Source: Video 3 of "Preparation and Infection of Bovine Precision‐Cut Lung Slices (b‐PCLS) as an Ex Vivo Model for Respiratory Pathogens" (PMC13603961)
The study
The authors describe how to cut 300 µm slices from agarose-filled lungs of freshly slaughtered cattle, keep them in culture, check their viability, inoculate them with respiratory bacteria or virus, and extract RNA.

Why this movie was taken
It belongs to the bacterial inoculation protocol. Slices, preferably with cilia beating along at least 80% of the visible bronchiole lining beforehand, receive 1 mL of Pasteurella multocida suspension (10⁶ CFU per slice) in antibiotic-free medium at 37°C. This one is seen 3 h after inoculation. It is a single view of one bronchiole in a slice under an inverted light microscope at 40× magnification; no stain or fluorescent marker is described. The authors judge cilia by eye along the lining of the bronchiole lumen. No uninfected control is shown in this file. Frame interval and playback speed are not stated; a scale bar is visible at lower right, but its length is not legible and not given.

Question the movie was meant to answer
What is the state of ciliary activity along the bronchiole lining 3 h after adding the bacteria?

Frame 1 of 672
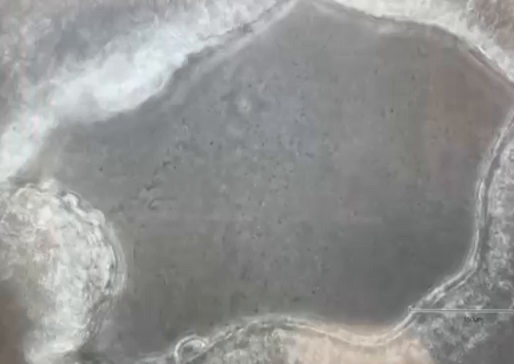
This bronchiole, cut across in a living slice of cattle lung, is lined by an epithelium that normally mixes ciliated cells with secretory cells such as club cells. In healthy airways, dynein motors spend ATP to slide the microtubules in each cilium, and neighbouring cilia beat several times a second in coordinated waves that carry mucus and trapped microbes toward the throat. The slice keeps this epithelium on its native wall but without blood flow, so no new leukocytes can be recruited. The experiment asks whether that clearance machinery still runs after 3 h with *Pasteurella multocida*, a non-motile bacterium whose endotoxin and other products could harm epithelial cells.

At this moment the airway keeps its architecture: the lumen is open, and a mostly continuous epithelial border follows the wall, with no large denuded stretch evident where it is in focus. On one side the wall bulges inward as a cobbled fold, probably rounded cell apices, edged by a thin paler rim that could be a ciliary fringe. The specks in the lumen may be shed cell fragments, mucus or bacterial clumps; unstained, they cannot be identified. Beating cannot be judged from one still, so ciliary function remains open, as does any bacterial effect without an uninfected control.

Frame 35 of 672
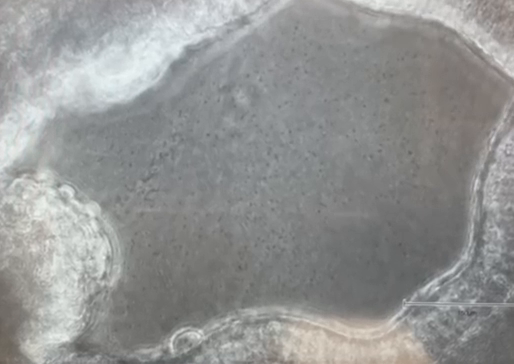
The bronchiole's cilia are probably beating, and the fluid in its lumen is moving. Along the far lining, and along the lining that carries the rounded body, the luminal border brightens and darkens from moment to moment in patches no wider than about one cell. The scale bar, the wall tissue and the hazy wall flicker much less, so camera shake does not explain it. Active cilia shifting the refraction at the cell border would give such a pattern, although single cilia are not resolved.

The fine specks support this reading. Once the camera's drift is set aside, they stream along the far lining toward the corner where its two stretches meet, and from both flickering linings out across the lumen toward the hazy wall. In mid-lumen they cover about an eighth of the scale bar's length over this interval, nearly all in the same direction, which thermal jostling would not give.

The clump beside the fold and the paler mid-lumen body stay put, so they are probably trapped, or rest in a plane the flow does not reach. The wall does not contract, and more specks become visible only because the picture sharpens.

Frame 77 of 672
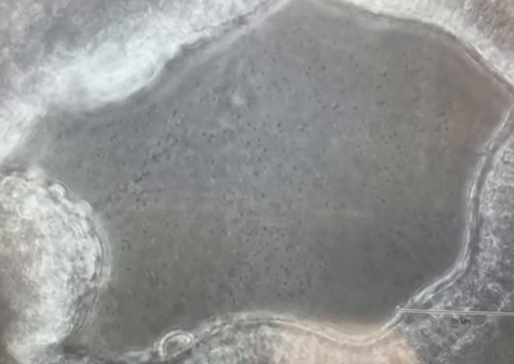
The airway keeps its fluid moving, and something now catches on its ciliated border. On the far lining, a little short of the corner, a dark point appears at the border around frame 57, and from about frame 65 a thin thread reaches from it into the lumen. It is probably a strand of mucus or cell debris that has snagged on the cilia or come into focus there.

Most fine specks travel together instead of mixing at random. Beyond the camera's shift, those in mid-lumen move about a sixth of the scale bar's length toward the hazy wall and the paler body, and those closest to the far lining run parallel to it toward the corner. *P. multocida* is non-motile, so even if some specks are bacteria they are being carried, most simply by cilia along the flickering far lining and the stretch bearing the rounded body.

The clump beside the fold stays in place while specks pass near it. The fold's apices and the rounded body remain seated, and there is no sign of muscle shortening.

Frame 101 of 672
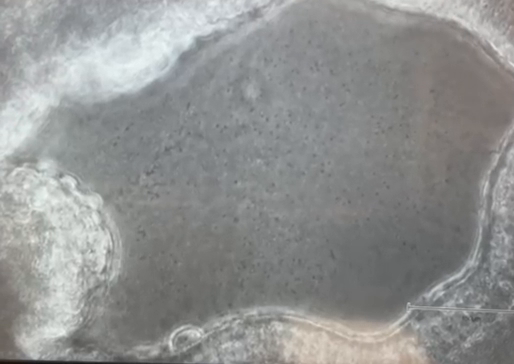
The ciliated lining drives more than one stream through this lumen. At the apex, where the hazy wall meets the far lining, specks move away from the apex into the lumen, while those from the far lining and from the stretch bearing the rounded body move the opposite way. The streams converge toward the paler mid-lumen body. Fluid that converges in one plane has to leave it, so the circulation probably also rises or sinks through the depth of the slice, out of view.

The borders of those linings keep flickering in small patches, more strongly than the scale bar, so beating cilia remain the simplest driver. The thread on the far lining stays anchored at its base and still points into the lumen.

The dark cluster just off the fold and the larger clump beyond hold their places although loose specks move past them. They are therefore probably stuck in mucus or residual agarose, or lie at another depth, and say little about whether cilia work. The fold's apices keep their outlines, and no muscle shortening is visible.

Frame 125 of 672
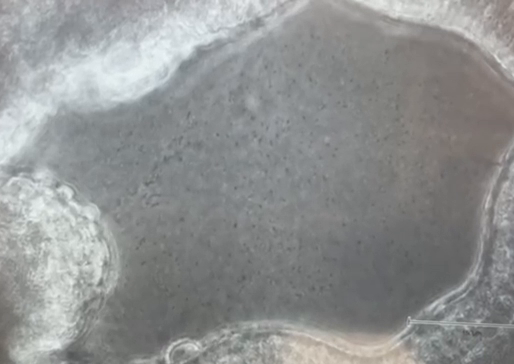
The epithelium keeps circulating the fluid, and the region beside the fold shows that still and moving material lie together. Loose specks move from the stretch bearing the rounded body past the fold and on toward the hazy wall. The branched clump and the paler mid-lumen body keep their places meanwhile, so they are held or lie outside the moving layer. Had only these fixed bodies been followed, the airway would have looked stagnant.

The far lining and the stretch with the rounded body go on flickering along their borders, consistent with beating cilia. The fold is different: its rim shows only weak, patchy flicker in this interval, hard to separate from the background. Its cilia may be fewer, differently angled or out of focus, and this view cannot tell these apart.

The fold's rounded apices keep their order and outlines, the round body stays attached, and wall, clump and scale bar shift together, so neither shedding nor muscle shortening is visible.

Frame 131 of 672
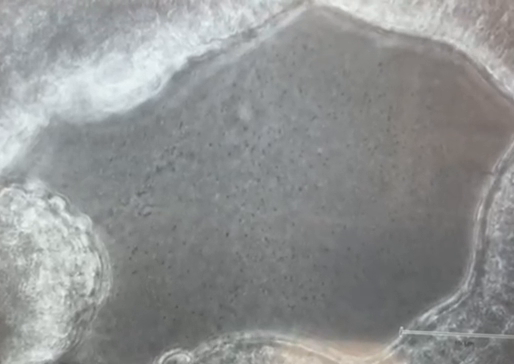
The lumen's fluid moves on smoothly during these few frames. The fine specks keep their spacing from one another, yet the pattern as a whole slides relative to the wall, in mid-lumen by about a fiftieth of the scale bar's length toward the hazy wall. Neighbours that keep their spacing while moving together are what slow, orderly, viscous flow produces; it is not evidence that they are stuck. These specks can therefore serve as tracers of the flow, unlike the clump beside the fold, which stays still.

The direction matches the earlier streams, including the run along the far lining toward the corner. The border of the far lining still flickers more than the hazy wall, as beating cilia would make it do, although six frames are too few to recognise a rhythm.

The fold's apices keep their order and the round body stays seated. Wall and scale bar shift together, so the airway does not narrow.

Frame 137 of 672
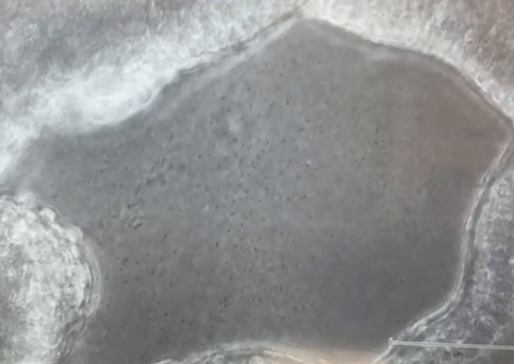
The bronchiole continues to move its luminal fluid over these six frames. Relative to the wall, the mid-lumen specks advance by about as much as before and in the same direction, toward the hazy wall, while those beside the fold drift more slowly the same way. The clump stays with the tissue.

The camera shifts the view quickly here, enough to carry the round body opposite almost out of frame, so its disappearance is not cell shedding. That movement also makes every sharp edge seem to flicker, the scale bar included. In these frames the specks are therefore the better evidence for working cilia, and the border flicker adds little.

The parallel contours along the fold and the far lining could include a ciliary layer over the cell apices, but refraction at the thick cut edge may contribute. The fold's rounded apices keep their order, none detaches, and no muscle shortening is visible.

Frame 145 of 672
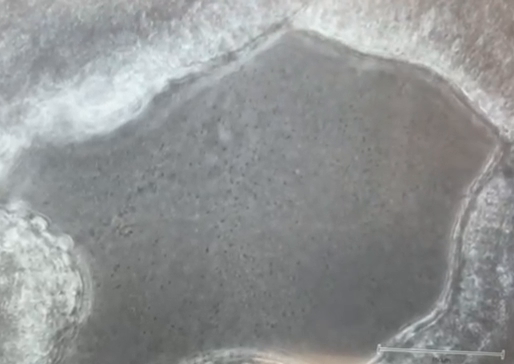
The ciliated border stays active where the two stretches of far lining lead up to their corner. Over these eight frames it flickers about twice as strongly as the scale bar, while the hazy wall remains quiet. Specks near the far lining still run toward the corner, so cilia along that stretch probably push fluid in this direction.

The small dark notch crossing the double contour is the base of the thread seen earlier. It keeps its place although fluid passes it, which fits a strand snagged on the epithelium better than a crease or a gap between cells. The lining beside it neither splits nor lifts off.

The clump near the fold and the paler mid-lumen body keep their spacing from the wall, whereas the loose specks around them move on. Wall and scale bar shift and tilt together, so the airway muscle has not visibly shortened, and the fold's apices remain seated.

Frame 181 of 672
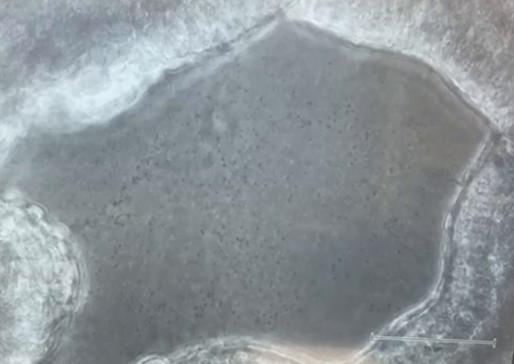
The thread caught on the far lining moves in the fluid beside the cilia. Its base stays fixed, but its free part bends and changes angle between frames 161 and 181 while the epithelium beneath it holds still. Moving fluid or direct pushes from beating cilia would do this, and the surrounding specks continue toward the corner past it.

The far lining and the lining opposite the fold still flicker along their borders. The bright, hazy wall does not, and flickers no more than deep tissue. That is not evidence of stopped cilia, because its blurred border probably slopes out of focus and beating there could go unseen.

As the view drifts back, the rounded body reappears on its lining, so its earlier loss was a framing effect and not detachment. The fold's apices stay seated, the clump and mid-lumen body move only with the wall and scale bar, and the hazy wall neither swells nor contracts.

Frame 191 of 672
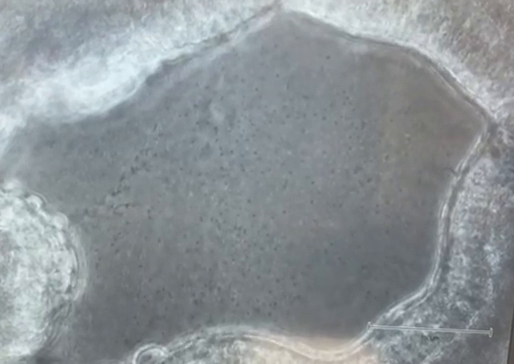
The airway's flow continues, and the thread on the far lining responds to it. Between frames 181 and 191 its free end curls toward the corner, the direction in which nearby specks travel, while its base holds still. Fluid drag or pushes from the cilia could bend it this way. In mid-lumen the specks still move as one stream toward the hazy wall and the paler body.

The rounded body opposite is more fully in view, still against the epithelial border. It is a smooth ring, roughly twice as wide as the rounded apices on the fold. It could be a swollen or blebbing cell, but its size also leaves room for a small loop of lining seen edge-on, so it is weak evidence of cell injury and cannot be tied to the bacteria without an uninfected slice.

The far lining keeps flickering while the hazy wall does not. The fold's apices stay seated, and the clump, wall and scale bar shift together.

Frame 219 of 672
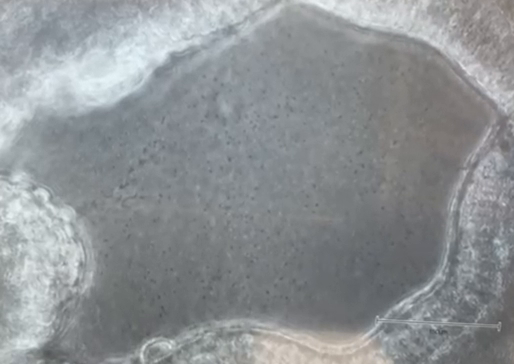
The thread on the far lining keeps changing shape while the epithelium that anchors it stays still. From its curled form it straightens to point into the lumen over roughly frames 195 to 219. A flexible strand in moving fluid, or one jostled by the cilia at its base, would behave like this, and it is probably mucus or debris.

The border around it flickers from moment to moment in patches about a cell wide or less, each on its own timing. Neighbouring patches are not in step, and no wave passing along the lining can be followed, so a coordinated metachronal wave is not shown. The frames may be too far apart to catch it. The combined action still moves fluid: specks in mid-lumen and beside the fold continue toward the hazy wall.

The ring opposite the fold keeps its size and its seat, so it gives no sign of growing injury. The fold's apices, branched clump and paler body shift with the wall and scale bar, and no muscle shortening is visible.

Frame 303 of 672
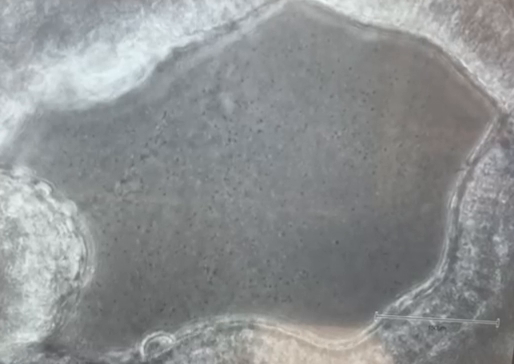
The bronchiole sustains both its ciliary activity and the flow it drives across this longer interval. Specks can be followed over many frames: in mid-lumen they move toward the hazy wall and the paler body at about one scale-bar length per 280 frames, beside the fold somewhat more slowly, and from the apex they come the opposite way to converge with the rest. Nearly all those in one region share a direction. They fail to match one to one across the whole interval because the stream has replaced them.

The luminal border of the far lining and of the stretch opposite the fold flickers along most of its length, and at a few places repeats at roughly every six to eight frames. With frames this far apart the true beat may be faster, and without the playback speed no frequency can be given.

The branched clump and paler body hold still amid this movement. The thread stays anchored, its free end now pointing obliquely away from the corner. The fold's apices and the ring stay seated, and the muscle has not visibly shortened.

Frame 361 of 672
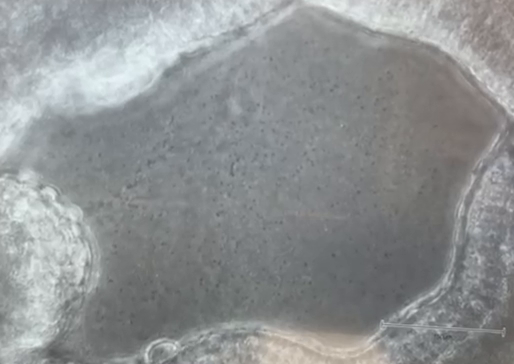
The ciliated border and the fluid beside it remain active, and the thread on the far lining folds against the epithelium. Around frames 319 to 343 it swings to lie along the lining, pointing toward the corner as the neighbouring specks travel, and afterwards only a short dark mark is left. Flow or the cilia probably pressed it down; part of it may also have left the focal plane. No released piece can be followed.

Loose specks keep their shared paths. They run toward the corner beside the far lining, toward the hazy wall in mid-lumen, and away from the apex at the top of the lumen, while the branched clump and paler body hold their places. The contrast between moving and fixed material is the same as before, so the flow shows no sign of failing.

The ring opposite the fold looks nearly closed, so a rounded cell or bleb is as possible as a loop of lining. The fold's apices stay seated and the muscle has not visibly shortened.

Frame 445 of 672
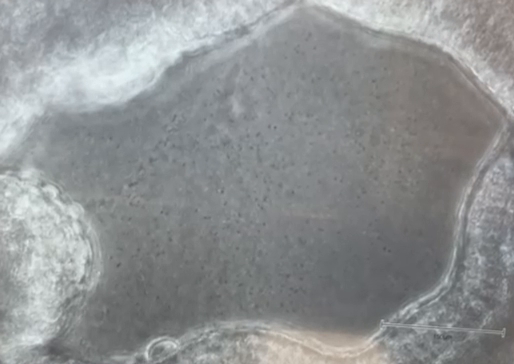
The bronchiole keeps a steady flow, and the thread on its far lining finally goes out of sight. The thread extends into the lumen again from about frame 391 to 435, so it had not come away earlier, but by about frame 443 it can no longer be seen. It may have been released by the passing fluid, or have folded or left focus; no detached piece can be followed, so its clearance by cilia is possible and not shown.

The changing pattern of specks is transport and not a loose rearrangement. In mid-lumen they move together toward the hazy wall and the paler body by more than a quarter of the scale bar's length, while the tissue and clump stay put. Those near the far lining head for the corner, and fresh specks take their place.

The borders of the far lining and of the stretch opposite the fold still flicker along most of their length, the fold's rim only in patches, and the hazy wall not at all. The fold's apices stay seated.

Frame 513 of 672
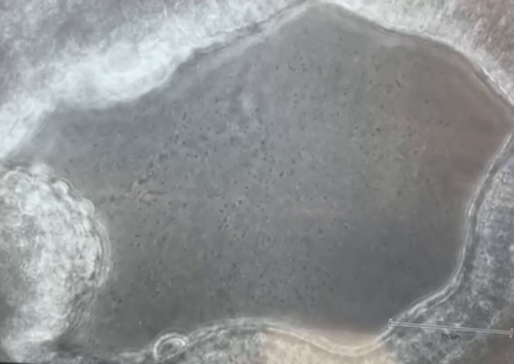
The fluid beside the inward fold carries particles steadily past the cells. Specks a short distance from the epithelium move from the stretch bearing the ring, along the fold's side and on toward the hazy wall, nearly all in the same direction, covering about a fifth of the scale bar's length over this interval. The fold's rounded apices and the branched clump stay in place and in similar focus, so neither camera movement nor focus change explains it.

Such a shared direction is not thermal jostling. Cilia are the simplest driver, but the fold need not be the source: its rim flickers only in patches, whereas the far lining and the ring-bearing stretch flicker along most of their length. The specks could be bacteria, cell debris or mucus fragments, and the flow would carry any of them.

The thread is no longer visible on the far lining. The lining stays intact and the ring remains attached.

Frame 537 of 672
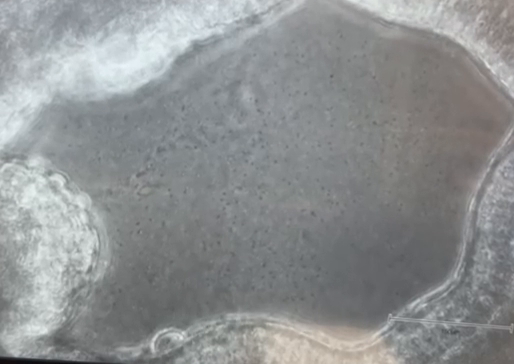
The recess between the fold and the hazy wall is being flushed. Specks inside it move together away from the fold, toward the hazy wall and out into the main lumen, at about two-thirds of the speed seen in mid-lumen. Fluid must be replaced as it leaves, so some probably enters from another depth or from beyond the field.

Which cells drive this is less certain. The fold's rim beside the recess flickers weakly and in patches, and the hazy wall opposite shows none, though it is out of focus. The flow could be generated locally by cilia that cannot be seen, or drawn along by the circulation set up by the strongly flickering far lining and ring-bearing stretch.

The branched clump at the recess mouth stays where it is while specks move past, so it is attached or lies at another depth. The fold's apices and the ring stay in place, and wall and scale bar move together, so the muscle has not visibly shortened.

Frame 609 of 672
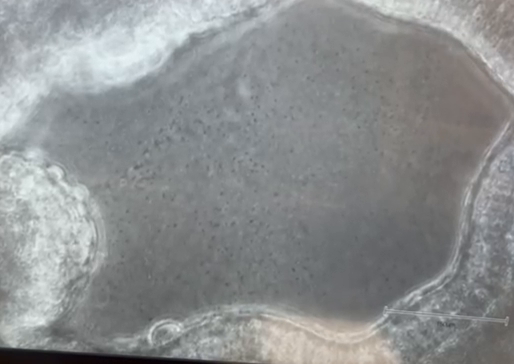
The bronchiole maintains its circulation. Opposing streams still meet near the paler mid-lumen body: one comes from the apex, the other from the far lining and the ring-bearing stretch. The recess beside the fold goes on emptying toward the hazy wall. The borders of the far and ring-bearing linings flicker as before, so there is no sign that ciliary activity is fading during the recording.

The branched clump keeps its place, but the oval outline at its end nearest the cells flattens and becomes indistinct. Passing specks and a small focus change are enough to explain that, since the paler mid-lumen body also loses its lower outline. A soft mucus strand flexing in the stream is possible too. No piece visibly leaves the clump.

The fold's rounded apices and the attached ring stay in place, and the wall shifts with the scale bar, so neither shedding nor muscle shortening is evident.

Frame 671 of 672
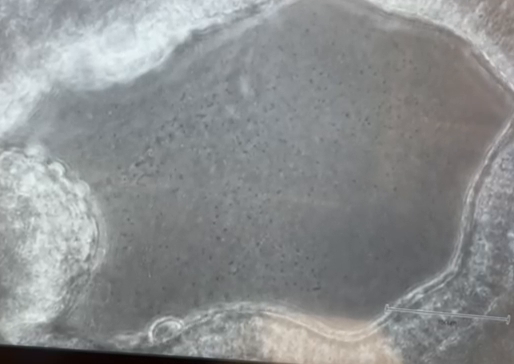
The bronchiole ends the recording with an intact lining whose cilia, by two separate signs, are still working 3 h after *P. multocida* was added. The borders of the far lining and of the ring-bearing stretch still flicker about twice as strongly as the scale bar, and the specks still stream: toward the hazy wall in mid-lumen, away from the apex above, and out of the recess beside the fold. Their mid-lumen speed is close to that at the start, so no decline in transport is apparent.

The activity is uneven. The fold's rim flickers in patches along roughly half its length, and the hazy wall shows none but is out of focus. The branched clump stays at the mouth of the recess, and its outlines become distinct again without any piece leaving, as a small focus change would allow.

The fold's apices keep their order, the nearly closed ring stays attached, and no muscle shortening is visible. Individual strokes are not resolved, and without an earlier view of this bronchiole or an uninfected slice, a partial effect of the bacteria cannot be excluded.

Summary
In bronchioles, ciliated cells beat to move mucus and microbes, while secretory cells help supply the fluid and mucus being moved. This slice was filmed 3 h after *P. multocida* inoculation. Times are frame numbers, as the interval is unknown.

The lining stayed intact from frame 1 to 671: the cobbled apices stayed seated on the inward fold, and the ring remained on its lining, apart from leaving view around frames 137–181. No muscle shortening was evident. Throughout, the borders of the far lining and the ring-bearing stretch flickered rapidly in patches about a cell wide or less, while the scale bar and deep tissue did so much less. Fine specks streamed the whole time: along the far lining toward its corner, from both flickering linings toward the hazy wall, from the apex the opposite way, and out of the recess beside the fold. In mid-lumen they covered about one scale-bar length per 280 frames. The branched clump and paler mid-lumen body stayed put, probably trapped or at another depth. A thread anchored on the far lining appeared at about 57–65, bent and swung, and was gone by about 443.

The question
Cilia along much of the lining are very probably still active 3 h after inoculation. The evidence is the border flicker and the coherent, persistent flow of specks beside it. Flicker exceeds what the scale bar shows along about nine-tenths or more of the far and ring-bearing stretches, and along at most about half of the fold. The hazy wall shows none, but it is out of focus, so a figure for the whole lining is not secure. The authors' other video, of ciliary activity at 20×, shows the same kind of border flicker along part of its lining. Neither flicker nor mid-lumen speed clearly declined from start to end. Single strokes, a true beat frequency and a travelling wave were not resolved. Without this bronchiole's view before inoculation or an uninfected slice, a partial bacterial effect cannot be excluded. In cultured bovine airway epithelium, *P. multocida* caused a marked loss of ciliated cells by 24 h while the barrier held [PMC7681981], so working cilia at 3 h do not predict the later outcome.

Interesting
1. Streams from opposite sides converge near the mid-lumen body (77–101, 537–609). Fluid converging in one plane must leave it, so the slice probably holds a three-dimensional circulation in place of one-way clearance. The convergence is clear; the vertical part is inferred. Tracer beads imaged at several depths, with and without reversible ciliostasis by 2% salt, as used in pig slices [PMC6052543], would test this.

2. Activity is uneven: strong on the far and ring-bearing linings, patchy on the cobbled fold (219–303, 609–671). The fold may have fewer ciliated cells, be losing function, or only be cut at another angle. The difference is clear; its cause is a guess. High-speed imaging before and after inoculation, then staining for acetylated tubulin and a club-cell marker, would separate these.

3. The lumen holds many loose specks (125, 445, 671). Evenly suspended, 10⁶ bacteria in 1 mL would average one per 100 µm cube, so most are probably debris unless bacteria have grown or become concentrated there. Confidence is low. Labelled bacteria, timed CFU counts and bacteria-free slices would test this.

